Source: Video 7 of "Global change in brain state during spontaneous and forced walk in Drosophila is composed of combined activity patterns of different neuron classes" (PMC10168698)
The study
The authors image calcium across the whole brain of head-fixed adult female flies by fast light field microscopy while the legs are free, and compare brain activity with behaviour such as walk, rest, grooming and turning.

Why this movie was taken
It is the forced-walk experiment. A motor-driven, rubber-coated rod under the legs is switched on and off (1.5 to 6 mm/s in the study), so walking is imposed rather than chosen. Small panel, upper left: brain activity, by the methods a maximum projection of the GCaMP fluorescence change (ΔF/F; brighter means a larger calcium rise). Large panel, right: infrared camera view of the fly from the side, on the substrate; the round object below it should be the rod seen end-on, though its shape alone does not exclude a ball. The GCaMP version and driver are not stated for this movie (probably pan-neuronal). Frame interval, playback speed and scale are not given.

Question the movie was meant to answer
What does activity across the brain do, if anything, when the fly is made to walk by the moving rod, compared with when the rod is still?

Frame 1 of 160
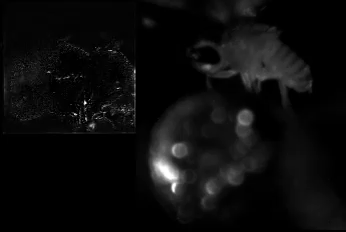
A fly's walking engages two linked nervous centres: the brain, which decides and steers, and the ventral nerve cord in the thorax, whose motor circuits drive the legs and receive feedback from leg proprioceptors and touch receptors. Ascending neurons carry that leg information up to the brain, while descending neurons carry commands down. GCaMP brightens when calcium enters active neurons, so the ΔF/F projection reports, with some lag, where activity has risen across the brain. In other fly studies, spontaneous walking is accompanied by broad brain activation. Such activation could come from the decision to walk, from neuromodulation and arousal, or from the legs' own feedback. Moving the substrate imposes the stepping, which tests whether movement without free initiation is enough.

At this moment most of the brain is near its calcium baseline: the central neuropil and optic lobe regions are largely dark, with only a few bright spots and strands, mainly near the ventral midline. Those could be active neurites, but the thin lines along tissue edges could equally come from slight brain movement. The fly is held above the rod with its legs extended downward; a single frame cannot show whether it is stepping or whether the rod is turning.

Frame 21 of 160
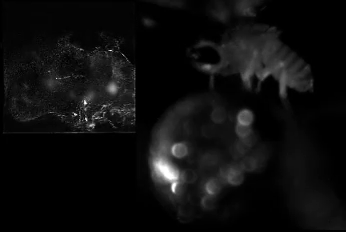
The fly shifts its own legs on a motionless rod, and its brain follows with a weak, patterned calcium rise. The legs keep one posture until about frame 10. By frame 11 a leg swings up across the thorax, by frame 17 the foreleg has dropped and by frame 19 the hind leg stands differently, after which they hold still. The spots on the rod do not move at all, so this is a spontaneous change of posture, neither forced nor a walk.

The brain is still mostly dark at frame 11. Faint patches appear at frame 14, then a V-shaped pair flanking the ventral midline peaks at frame 18 with a weaker, widespread rise. By frame 21 that pair is fading, while compact patches have appeared on both lateral sides since frame 20, much more strongly on one.

This order fits leg feedback reaching the brain through ascending neurons, but GCaMP lag could hide earlier commands, which a self-chosen movement must involve. The lateral patches light up only after the legs have settled, so they look less like a readout of leg motion. The sharp midline spots and edge lines fade and return in the same places, which favours slight brain movement over neurite activity.

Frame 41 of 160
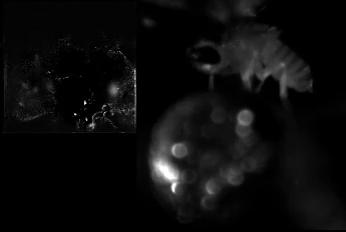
The fly stands almost still on the motionless rod, and most of its brain quiets while one mirror-image pair of lateral regions stays active. The legs keep essentially one posture throughout. The weak, widespread calcium rise fades first around the midline, between frames 24 and 31, then from the dorsal region on the more active side. By frame 38 the central brain is uniformly dark, as expected if its drive ended with the leg movements and GCaMP then decayed.

The bright lateral patch behaves differently: it strengthens until about frame 29, dims to roughly half by frame 38 and recovers slightly by frame 41. Its weaker counterpart on the other side rises and falls in step with it, so the two probably share an input rather than firing independently. A rise continuing in a still fly weakens leg movement as its sole cause. A sensory or internal signal reaching both sides, posture or load input, or spontaneous activity could maintain it; its neuropil cannot be identified here. Faint small patches in the opposite lateral brain may be similar resting activity.

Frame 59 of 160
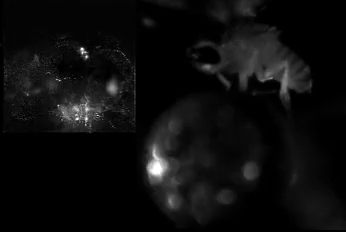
The rod starts to turn, carries the fly's feet with it, and the fly's ventral brain responds within a few frames. At frame 45 the rod had jumped toward the head by about a twentieth of its width, tugging the feet slightly without a step, and the ventral brain stayed dark. Rotation begins at frame 55; the foreleg is dragged tailward on the surface by frame 56, and by frame 59 several legs hold new positions. Feet carried along before they step fit a movement imposed by the motor, although its state is not displayed.

The central brain is still quiet at frame 56; by frame 57 a broad patch spans the ventral midline, and it strengthens by 59. It lies just ventral to the pair active in the first movement. This is probably the gnathal ganglia, which receive ascending neurons that report walking and other actions (PMC10076225). The order favours leg feedback, but descending neurons also have dendrites there. The sharp, grid-like detail within the patch may be brain movement; the diffuse rise is harder to explain that way.

A dorsal midline cluster brightens from about frame 49, before rotation, so stepping did not start it. The mirror-image lateral pair brightens abruptly at the jolt, fades, and brightens again as rotation starts, so it may respond to a sensory change such as vibration or touch, though it was also active with no rod movement.

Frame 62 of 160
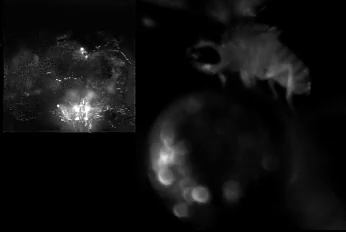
The fly is now stepping continuously, and calcium activity is building and spreading beyond the ventral patch. The legs take a new posture and the substrate's surface pattern changes in every frame, so this is sustained movement rather than one adjustment.

The probable gnathal ganglia brighten further, and by frame 60 a roughly symmetric pair of diffuse patches appears just dorsal to them and strengthens, in the place where the V-shaped pair lit up during the fly's own leg movement. By frames 61 to 62 a weaker rise reaches both lateral sides. This sequence fits leg input entering ventrally and being relayed onward, but GCaMP lag and shared arousal or motor signals could give the same order. The symmetric, soft-edged rise is hard to explain by brain movement, unlike the sharp midline spots.

The lateral patch that was active at rest, and had brightened again as the rod started, sinks into the rising background by frame 62, and its weaker counterpart dims as well. A brief response to the start that is already ending would explain this, as would suppression of that neuropil by walking; one onset cannot decide.

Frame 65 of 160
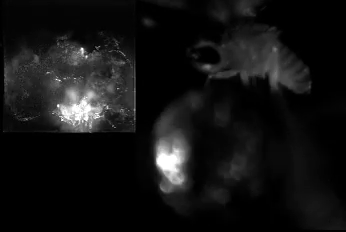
The fly keeps stepping, and the calcium rise is now spreading from the ventral brain to much of the rest. The foreleg goes from hanging down to reaching forward beneath the head while the hind leg is drawn in from its rearward extension, as expected of legs cycling through stance and swing. The substrate pattern keeps changing with them.

The probable gnathal ganglia brighten into a nearly continuous patch and the pair just dorsal to them strengthens, so calcium is still accumulating as the steps continue. By frame 65 a diffuse rise also appears in the dorsal brain, more clearly on one side of the midline, with a weak background increase across the central brain. Light blurred from the ventral patch could explain its halo, but not the separate dorsal rise.

Leg signals relayed beyond their ventral entry zone could produce this spread, as could an arousal signal, such as neuromodulator release, acting on many neuropils. The one-sided dorsal activity may be unrelated to stepping.

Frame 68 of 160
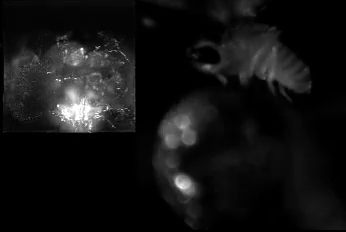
The fly keeps walking, and its brain's calcium response appears to move from a ventral build-up toward a plateau, while dorsal and lateral activity still grows. The surface spots rise past the front of the substrate and turn clockwise, so its top passes from head to tail beneath the feet, the direction expected for forward walking. The foreleg reaches forward until frame 67 and has been repositioned by frame 68, while the hind legs also shift.

The probable gnathal ganglia and the pair dorsal to them change little, consistent with sustained input balancing calcium clearance, although display saturation could hide a further ventral rise. The dorsal patch brightens, and a weaker rise now appears across the midline, making purely one-sided activity less likely. A ring-like outline in one lateral central region could be a neuropil border revealed by activity or by slight brain movement.

Relayed leg feedback or slower arousal could both recruit these regions; the rotation direction cannot show whether motor or fly drives it.

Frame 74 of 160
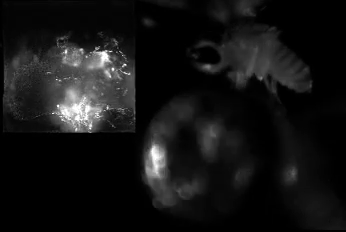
The fly keeps walking, and its brain's response becomes bilateral dorsally while the ventral response holds or starts to ease. The foreleg reaches forward by frame 69, then its lower segments sweep tailward and fold beneath the body by frame 73, a stance-like retraction matching the head-to-tail motion of the surface underfoot. A hind leg changes posture over the same frames.

From frame 71 the dorsal region across the midline brightens, and by frame 74 it outshines its partner, which stays nearly steady. Its diffuse glow suggests real neural recruitment, although the sharp strands beside it may be brain movement. Such late, unequal recruitment despite continuing steps points to slower relays, arousal or a turning-related signal rather than direct leg feedback alone.

The probable gnathal ganglia remain bright but look slightly weaker, possibly because their input adapts. The lateral ring-like outline fades while walking continues, so it is not a steady walking signal.

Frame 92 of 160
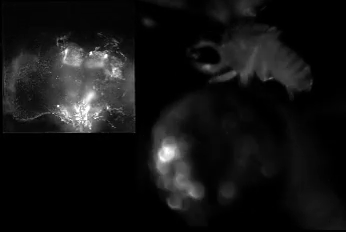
The fly keeps walking, and its brain activity becomes more selective instead of growing everywhere. The legs and surface pattern keep changing, and by frame 92 the foreleg reaches forward under the head. From about frame 84 the rod shows the same surface pattern it had when it started, so one turn takes about 29 to 30 frames; such regular turning suits a motor better than a fly's own strides. Its outline sways headward and then tailward within the turn, so leg load may vary with each revolution.

The probable gnathal ganglia remain active, but their diffuse glow contracts apart from a brief recovery around frame 81, consistent with adapting leg input. Just dorsal to them, the once-symmetric pair diverges: from about frame 79 one side brightens into an elongated patch, strongest near frame 90, while its partner, after a short revival at 81, declines. Uniform arousal cannot easily explain opposite changes. This could be the posterior slope, where other work finds V-shaped activity patterns and left-right differences linked to turning (PMC6395010), so attempted steering or uneven leg loading is plausible; no turn is visible from the side.

The dorsal pair stays active and becomes more even, which weakens my turning-related reading of its earlier imbalance. A lateral patch beside it also strengthens, though its grainy texture may include movement.

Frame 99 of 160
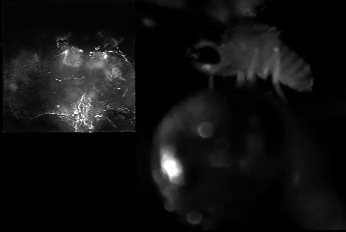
The fly keeps stepping, yet its brain response subsides, most strongly in the ventral brain, so ongoing leg movement alone does not hold this calcium high. The foreleg alternates between reaching forward under the head and pointing down onto the substrate, the hind legs reposition, and the surface pattern changes throughout.

The elongated one-sided patch, possibly in the posterior slope, weakens by frame 95 and has nearly gone by frame 99, making it a transient, as a brief steering attempt or uneven leg load could produce. Between frames 92 and 99 the diffuse glow of the probable gnathal ganglia loses nearly a third of its brightness, the central brain and the dorsal-lateral patch about a quarter, and the dorsal pair about a sixth. They decline together, so a shared cause such as waning onset-related arousal fits at least as well as sensory adaptation; the larger ventral loss could add adaptation of leg input.

Sharp strands at the ventral midline and rows of dots across the central brain stand out by frame 97; a brain shift probably explains these, but would not easily dim diffuse regions across the whole brain.

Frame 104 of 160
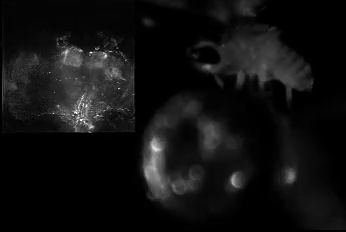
The fly keeps stepping while its brain response goes on weakening, leaving a mostly dorsal pattern. The foreleg slants tailward at frame 101, is lifted or folded out of view at 102, reaches down again at 103 and slants tailward at 104, which fits retraction, swing and renewed stance within about three frames. The middle and hind legs also change posture.

The dorsal pair and its lateral neighbour keep their shape but dim by roughly a fifth, about as much as the ventral brain over the same frames. They do not rise and fall with single steps, as expected of a slowly declining drive, or of GCaMP too slow to follow each stride. The ventral midline strands and dorsal edge line weaken by frame 104, probably as the brain shifts back, yet the probable gnathal ganglia do not regain their earlier broad glow. This makes movement a less likely cause of the ventral decline. A fall shared by all regions while the rod turns at the same pace favours fading arousal or general adaptation over a change in the legs.

The substrate's outline drifts headward again, as in each revolution, so leg load may vary as it turns, but no matching brain change appears.

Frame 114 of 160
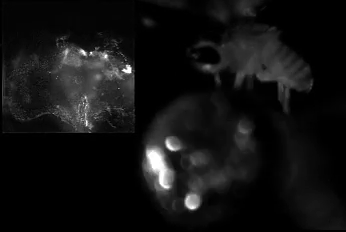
The fly keeps walking, and a few small sites become strongly active while its broader walking response levels off. A middle or hind leg is drawn up along the flank at frames 107 to 109, then extends downward by frames 111 to 114. The surface pattern keeps changing, so stepping has not stopped.

A compact site at the lateral edge, beside the dorsal-lateral patch, lights up abruptly between frames 109 and 111 and peaks at 113; a small round patch beside the midline appears at the same time, and a small dorsal midline cluster follows by frame 114. None coincides with walking onset, so they probably reflect local firing unrelated to steps, although tissue-edge movement could contribute at the edge site. The midline cluster lies near where one brightened at rest around frame 50, and could include neurosecretory cells of the pars intercerebralis, but position alone cannot identify it.

The dorsal pair ends its decline and holds nearly level. The probable gnathal ganglia also level off, keeping a dim diffuse glow at about two fifths of its peak beneath the sharp midline strands. A response that falls and then settles during unchanged forced walking fits adaptation or waning arousal to a lower steady state.

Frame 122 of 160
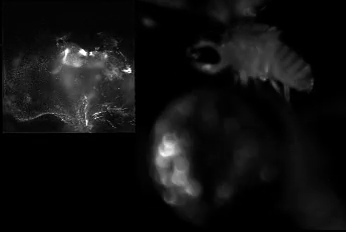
The fly keeps walking, and one side of its dorsal brain becomes more active again while the ventral response stays low. A hind or middle leg is held up across the flank at frames 119 and 121, and legs point down again by 122, so stepping continues on the turning surface.

One member of the dorsal pair brightens gradually by about a third, from around frame 115 and clearly by frames 121 to 122, and a weaker diffuse glow just ventral to it on the same side stands out; its partner changes little. Because this develops long after walking began, without a ventral rise, renewed leg-feedback drive through the gnathal ganglia is an unlikely cause. Local dorsal activity, internal state or an attempted turn are possible, and uneven leg load cannot be excluded as the substrate drifts tailward.

The lateral-edge site dims and shrinks steadily through the interval, falling to about half by frame 122, as expected when a local burst ends and GCaMP decays. The dorsal midline cluster instead keeps brightening to about frame 117 and then stays bright. These sites therefore follow different time courses during the same walk.

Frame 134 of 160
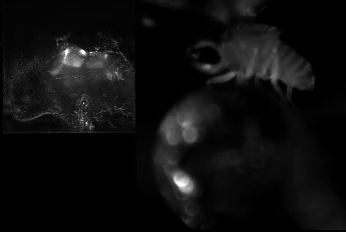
The rod halts and the fly stops stepping with it, after which its walking-related brain activity fades at different rates in different places. Foreleg and surface pattern still change through frame 127, but from frame 128 the surface is motionless and the legs settle at once, with the foreleg reaching forward under the head. The rod has turned about two and a half times at an even pace, so this abrupt joint arrest fits the motor being switched off and the fly not walking on, although the motor's state is not displayed.

The probable gnathal ganglia lose about half of their remaining diffuse glow by frame 134 and the central brain about a quarter, as expected when walking-related drive ends and GCaMP clears; even late in the walk, part of the ventral signal therefore still depended on movement. The unequal dorsal pair loses only about a seventh, so its drive ends later or its calcium clears more slowly. The dorsal midline cluster shrinks, and the lateral-edge site, already dimming, disappears.

Around frame 131, just after the stop, a compact patch on one lateral side and a fainter one opposite light up for a few frames, where the mirror-image pair was active before walking. That pair may respond to changes such as a halt, or be released when walking ends.

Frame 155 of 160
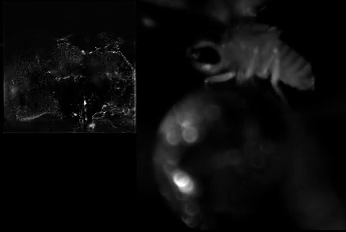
The fly stays at rest on the halted substrate, and the dorsal activity that outlasted walking gradually ends. The dorsal pair dims steadily rather than holding a plateau, apart from a small revival of one side near frame 139; it falls to half of its brightness at the stop only by about frames 144 to 149, against frame 134 for the ventral brain, and is almost gone by 155. The same indicator cleared much faster ventrally, so slow decay of GCaMP alone is an unlikely explanation, unless these neurons clear calcium slowly. Firing there probably tapered off at rest; internal state or slow neuromodulation could sustain it.

The central and ventral brain darkens further, as expected without stepping input. Faint lateral patches come and go, including the mirror-image pair near frame 141 and a far-lateral one that strengthens by 151, probably resting activity.

Between frames 152 and 155 a hind leg is repositioned although the surface has not moved, so this is the fly's own small adjustment. The sharp midline spots and dotted rows flash on at frame 155 but did so also at 138, 144 and 149 with the legs still, so they suggest small brain movements of other origin. No broad diffuse rise accompanies the leg shift, although one could still lag behind.

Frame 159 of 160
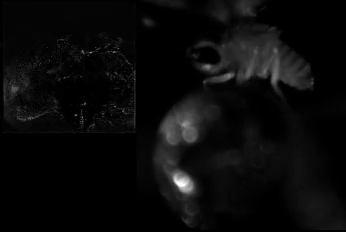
The fly stays at rest and its central brain settles to near baseline, so the small hind-leg adjustment did not recruit the broad activity seen during walking. The leg keeps its new posture on an unmoving surface, and through frame 159 no diffuse rise follows in the probable gnathal ganglia, while the last trace of the dorsal pair disappears. The delayed response I left open therefore did not appear, perhaps because one brief movement gives too little feedback for GCaMP to report.

The sharp ventral midline spots and strands drop abruptly by frame 156, faster than the earlier diffuse responses faded, which supports brain movement as their source. One far-lateral patch, probably in the optic lobe, brightens to about frame 157 and then eases, consistent with local activity at rest.

Overall, activity spread from the ventral brain after the rod began to turn, then narrowed and settled at a lower level during continued stepping. Leg feedback fits the onset, but this single movie cannot separate it from motor commands or arousal, and the dorsal and lateral sites partly followed their own timing.

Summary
A walking fly's nerve cord drives its legs and sends leg signals to the brain through ascending neurons, while descending neurons carry commands back. GCaMP reports the resulting activity with a lag. While the rod was still, the fly shifted its own legs (frames 11–19) and a weak, patterned calcium rise followed, gone from the central brain by frame 38. The rod jolted at frame 45 without a step or a ventral response. It began to turn at frame 55 and carried the feet with it. Diffuse activity appeared in the ventral brain, probably the gnathal ganglia, by frame 57, then spread to central, lateral and dorsal regions by frames 65–74. The rod turned evenly, once per 29 to 30 frames. As stepping continued the response narrowed: a one-sided patch, possibly in the posterior slope, peaked near frame 90 and was nearly gone by 99, and the whole response fell, most of all ventrally, to a lower level by about frame 107. After the rod and legs halted (frame 128) the ventral glow fell to half by about frame 134, but the dorsal pair only by about frames 144–149. By frame 159 the central brain was near baseline.

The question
Largely answered for this fly. When the rod moves the legs, activity rises across much of the brain, beginning ventrally and becoming more selective. When rod and legs are still, most of the brain is quiet: compare frames 53 and 159 with 62, 74 and 92. Frames 55–65 show the onset and 128–155 the offset. The even turning and abrupt start and stop fit motor-imposed walking, and leg feedback fits the ventral onset. The study's companion movie of a fly whose brain–nerve cord connection is cut supports a need for that connection: its central brain shows no sustained rise while the rod turns, although it rises earlier in the same movie while the rod is still. The cut removes descending as well as ascending signals, so it does not isolate leg feedback. Motor state is not displayed here, and arousal, motor commands and GCaMP lag remain possible. This is one sustained bout without a spontaneous walk for comparison; the fly's own leg shift gave a ventral rise of only about a sixth of the forced one. Sharp strands probably reflect brain movement.

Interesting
1. The response wanes during continued, even stepping (frames 92–107), most strongly in the ventral brain, then levels off. Sensory adaptation or fading arousal could explain this; because all regions fall together, a shared cause is plausible. I am fairly confident in the decline, less in its cause. Image ascending axons and gnathal neurons during repeated, longer rotations, with a calcium-insensitive marker to correct for movement and bleaching.

2. The dorsal pair outlasts walking, fading over about 30 frames while the ventral brain fades several times faster. It could carry a persistent internal or neuromodulatory state, or clear calcium slowly. I am fairly confident in the slow decline, but not that walking caused it. Repeat stops after varied walk durations, and image or silence identified aminergic neurons.

3. A mirror-image pair of lateral patches is active when the fly is still, brightens abruptly at the rod's jolt (frame 45) and start (frame 55), is lost in the walking background, and flashes again just after the stop (about frame 131). It may report sensory change, such as vibration or touch, or be suppressed by walking; confidence is low because it was also active without rod movement. Align many jolts, starts and stops to motor timing, register the patches to a brain atlas, and test rod vibration that does not move the legs.

